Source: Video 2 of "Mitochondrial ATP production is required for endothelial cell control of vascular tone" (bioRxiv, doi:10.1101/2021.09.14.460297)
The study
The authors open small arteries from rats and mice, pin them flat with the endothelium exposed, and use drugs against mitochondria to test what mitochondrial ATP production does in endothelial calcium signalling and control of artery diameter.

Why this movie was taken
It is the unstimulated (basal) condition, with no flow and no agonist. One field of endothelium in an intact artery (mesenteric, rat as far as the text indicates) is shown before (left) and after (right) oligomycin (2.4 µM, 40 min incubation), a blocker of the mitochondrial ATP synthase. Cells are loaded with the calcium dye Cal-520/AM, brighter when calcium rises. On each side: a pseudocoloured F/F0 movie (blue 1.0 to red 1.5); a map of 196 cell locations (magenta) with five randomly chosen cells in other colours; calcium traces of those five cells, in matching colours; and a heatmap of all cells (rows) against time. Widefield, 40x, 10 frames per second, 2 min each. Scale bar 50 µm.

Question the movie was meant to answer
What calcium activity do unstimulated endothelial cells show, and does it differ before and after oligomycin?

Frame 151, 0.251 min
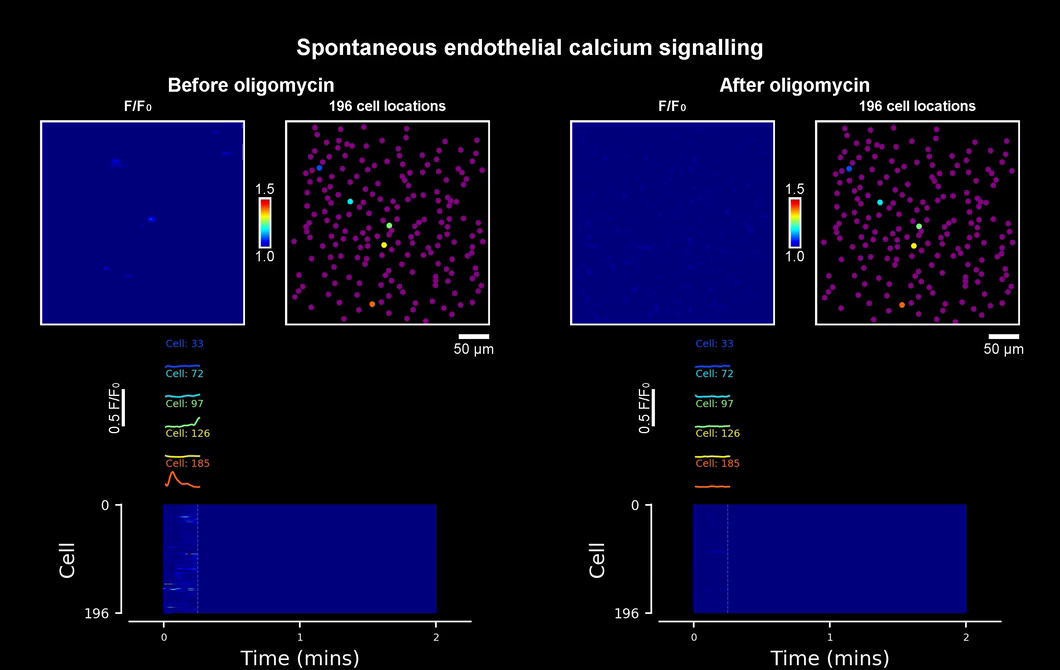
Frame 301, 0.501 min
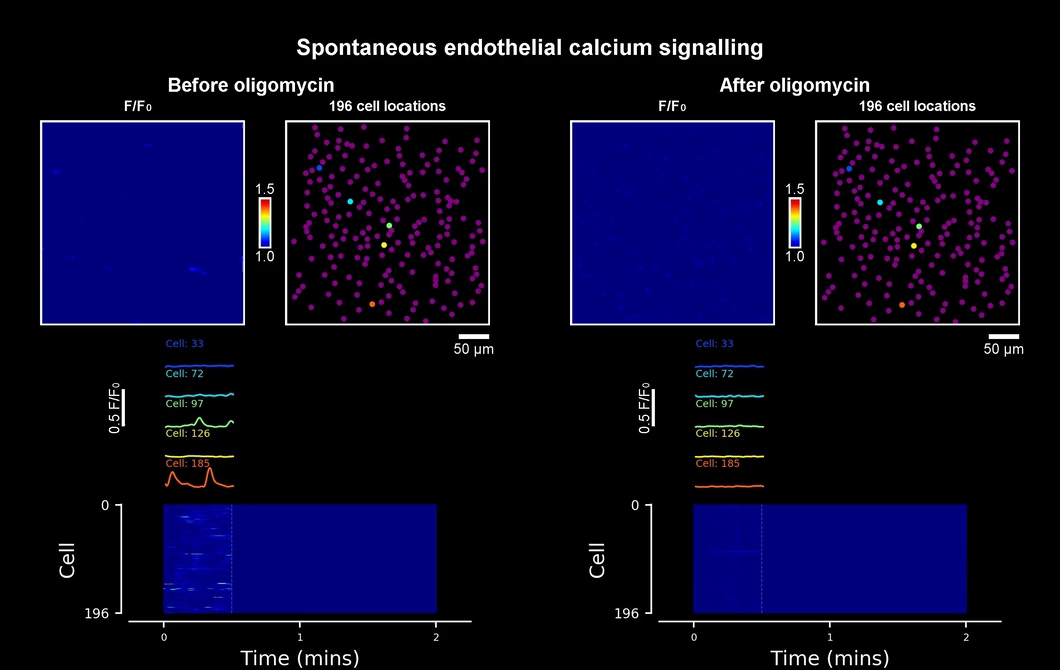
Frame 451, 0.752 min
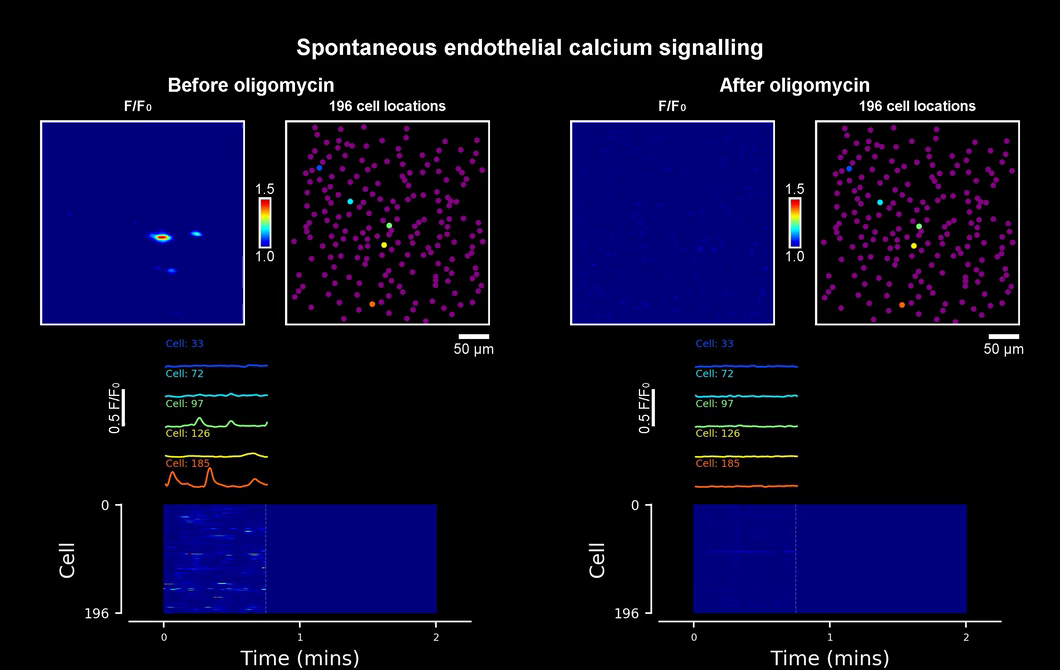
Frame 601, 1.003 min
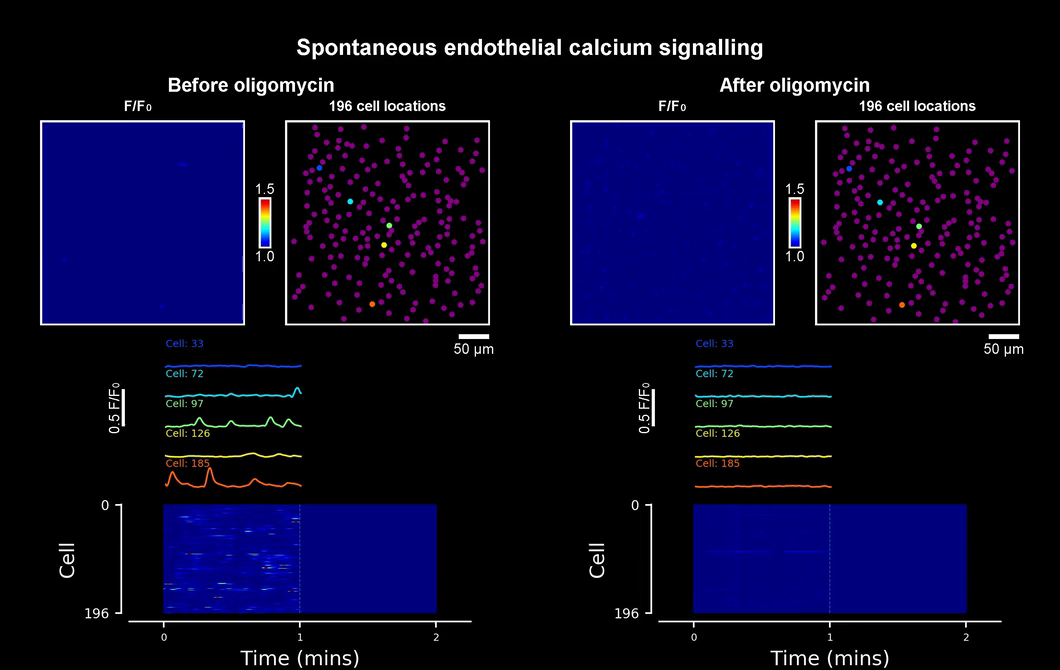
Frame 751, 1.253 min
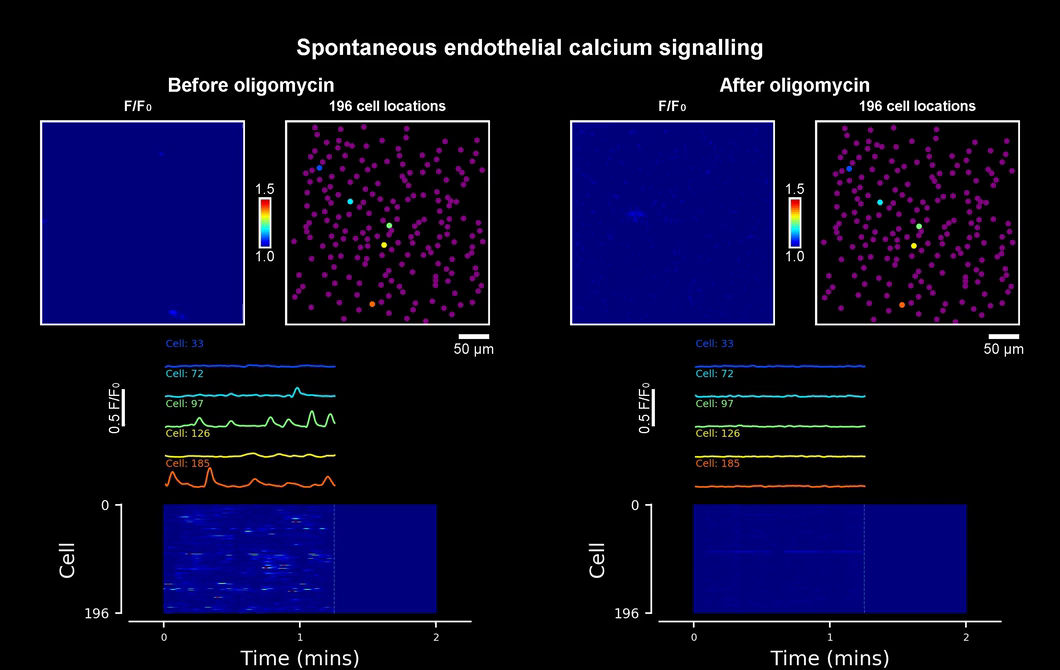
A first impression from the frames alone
Cell 97's fast rhythm may combine two alternating release sites. The frames show two sites roughly 20-25 µm apart along the long axis of the cells, with cell 97's marker between them. At the times of cell 97's trace peaks, the bright site is not always the same one: one end at about 1.08 and 1.43 min, the other at about 1.20 and 1.31 min, and both near 1.94 min. The two ends also light in succession at 0.227 and 0.251 min. So the apparent acceleration to 6-8 s intervals with shrinking peaks may not be one release site outrunning its recovery. Inference: the trace may merge two opposite ends of one cell, each with its own slower cycle, or two neighbouring cells. This would change my note about receptor or store recovery lagging. Positions are estimated from contact sheets.

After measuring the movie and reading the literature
Fast cell rhythm comes from one cell streak
An artery-lining cell that seemed to fire fast because two spots took turns follows small calcium waves running along one streak, while the second bright spot carries its own cell marker and is probably a neighbouring cell with its own slower rhythm.

The first reader suspected that cell 97's quickening calcium rhythm mixes two release sites taking turns. The two sites are real; the mixture is not supported in the basal movie. Two things cannot be tested here: there is no junction stain, so which cell each site belongs to is inferred, and the movie hides about the first 0.1 F/F0, so small events are invisible.

A long streak (L) and a compact spot (R) lie about 27 µm apart at their brightest points. Marker 97 is not between them: it sits on the right end of L. R has its own marker, so the authors counted another cell. Their measuring circle is 6.5 µm wide.

The drawn trace follows L. Of 12 basal peaks, 10 have an L event (chance 1.6, p 0.003). R coincides with 4 of 12, more than chance (p 0.014), but never without L. L explains 61% of the variance; adding R gains 0.005. R firing alone at 11 and 39.6 s leaves 0.025 and 0.011 in the trace. Two small peaks have no visible source, and at 85.8 s L is faint while R is bright, so R could add there.

Videos 3 and 4 show the same field and cells, so they are not independent. In Video 3 before flow, 4 of 4 peaks follow L at about 7 s intervals and none follows R. A rhythm this fast does not need R. After flow the account weakens: only 3 of 7 peaks have a visible L event, and R may reach the trace at 39.8 and 82.8 s.

All 10 basal L events peak on the left first and at the marker side later, at about 20 µm/s in the clearest. Some fade before the marker. Inference: peak height in the trace mixes release with spread. In Video 3, two events after flow lack the left end, so a second starting zone is possible. Why intervals shorten and events shrink is untested, and the first reader's earlier idea of slow recovery is neither shown nor removed.

The source paper draws this trace in its videos but does not analyse sites within cells; Figure 5, its figure of this experiment, uses another field. The group's 2018 paper already describes partial waves repeating from one location, with varying size and spread, in the same tissue (PMC6341391). What remains is one fast cell in one artery: about 5 events per minute against that paper's mean of 1.71. The result is ordinary and corrects the lead.

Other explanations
1. Trace 97 merges L and R as alternating sources (first reader): about 5% for the basal rhythm. For: two sites exist; R coincides with 4 of 12 peaks; after flow R may reach the trace twice. Against: 0 of 12 basal peaks has R without L; R-only events at 11 and 39.6 s leave 0.025 and 0.011; pre-flow Video 3 gives L 4 of 4, R 0 of 4.
2. Two starting zones within streak L: about 20%, and compatible with the best explanation. For: NMF splits L into two parts; in Video 3 the 45.6 s event is seen only at the marker end, and the 54.0 s event is absent at the left end; 109 s in Video 2 is brightest at the marker end. Against: 10 of 10 basal events, 109 s included, appear left first; clipping can hide a weak start.
3. L is two cells in a row (another marker lies at (96,98)): not excluded; the wave shows no pause along the streak at 64 s, but 0.2 s sampling is coarse. About 10%.
4. L and R are coupled neighbours: about 15%. For: basal p 0.06 and Video 3 p 0.02-0.05 at some windows. Against: p 0.11-0.29 at others; R leads at 116 s; three basal R events lack L. Windows were chosen afterwards.
5. Blur of R light into ROI 97: basal R-only rises are 0.001-0.013 (under 6% of R). Video 3 after flow shows larger rises (0.009-0.043, up to half of R at 83 s), which may be blur or coincident activity.
6. Duplicate frames or drift: 2 duplicate pairs in 600 frames; R's origin stays within about 1 px. Not an explanation.

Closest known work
PMC6341391 (Wilson et al., J Biol Chem 2018; opened): same tissue (rat mesenteric endothelium, en face, Cal-520, unstimulated). It reports that partial waves are the main activity, that a single location often gives repeated events whose size and spread vary (Fig. 1 C-E, kymograph along one cell), that spread to neighbours is rare, and a mean of 1.71 events per site per minute. Same: repeated events from one place with variable spread. Left as new: only that one selected cell reached 10 visible events in 2 min (about 5 per min), with stretches at 6-8 s; this is a faster example, not a new kind.
PMC9328419, PMC10952239, PMC12243451: seen as titles and openings only, not opened; they concern evoked waves between cells.

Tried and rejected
R as a source of the basal trace: regression adds 0.005. L-R coupling: circular shifts inconclusive; an earlier p 0.02 counted a false L peak at 11 s caused by R blur. ACh onset order: all within 0.4 s, cannot separate cells. Map-to-movie alignment control: trace 185 matches 2 px from its marker (0.84) and trace 97 at its own (0.72); trace 72 matches at its marker but its best pixel is a distant coincidence; traces 33 and 126 find no match, their events being weak, so alignment is shown for three of five cells. Direction control: not a camera effect, since another recurring site moves the opposite way in 10 of 10 events. Trace reads in checks (flow) were spoiled by labels or a wrong window and discarded. My first report said bleed-through was at most 10% of R everywhere; that holds only for the basal movie.

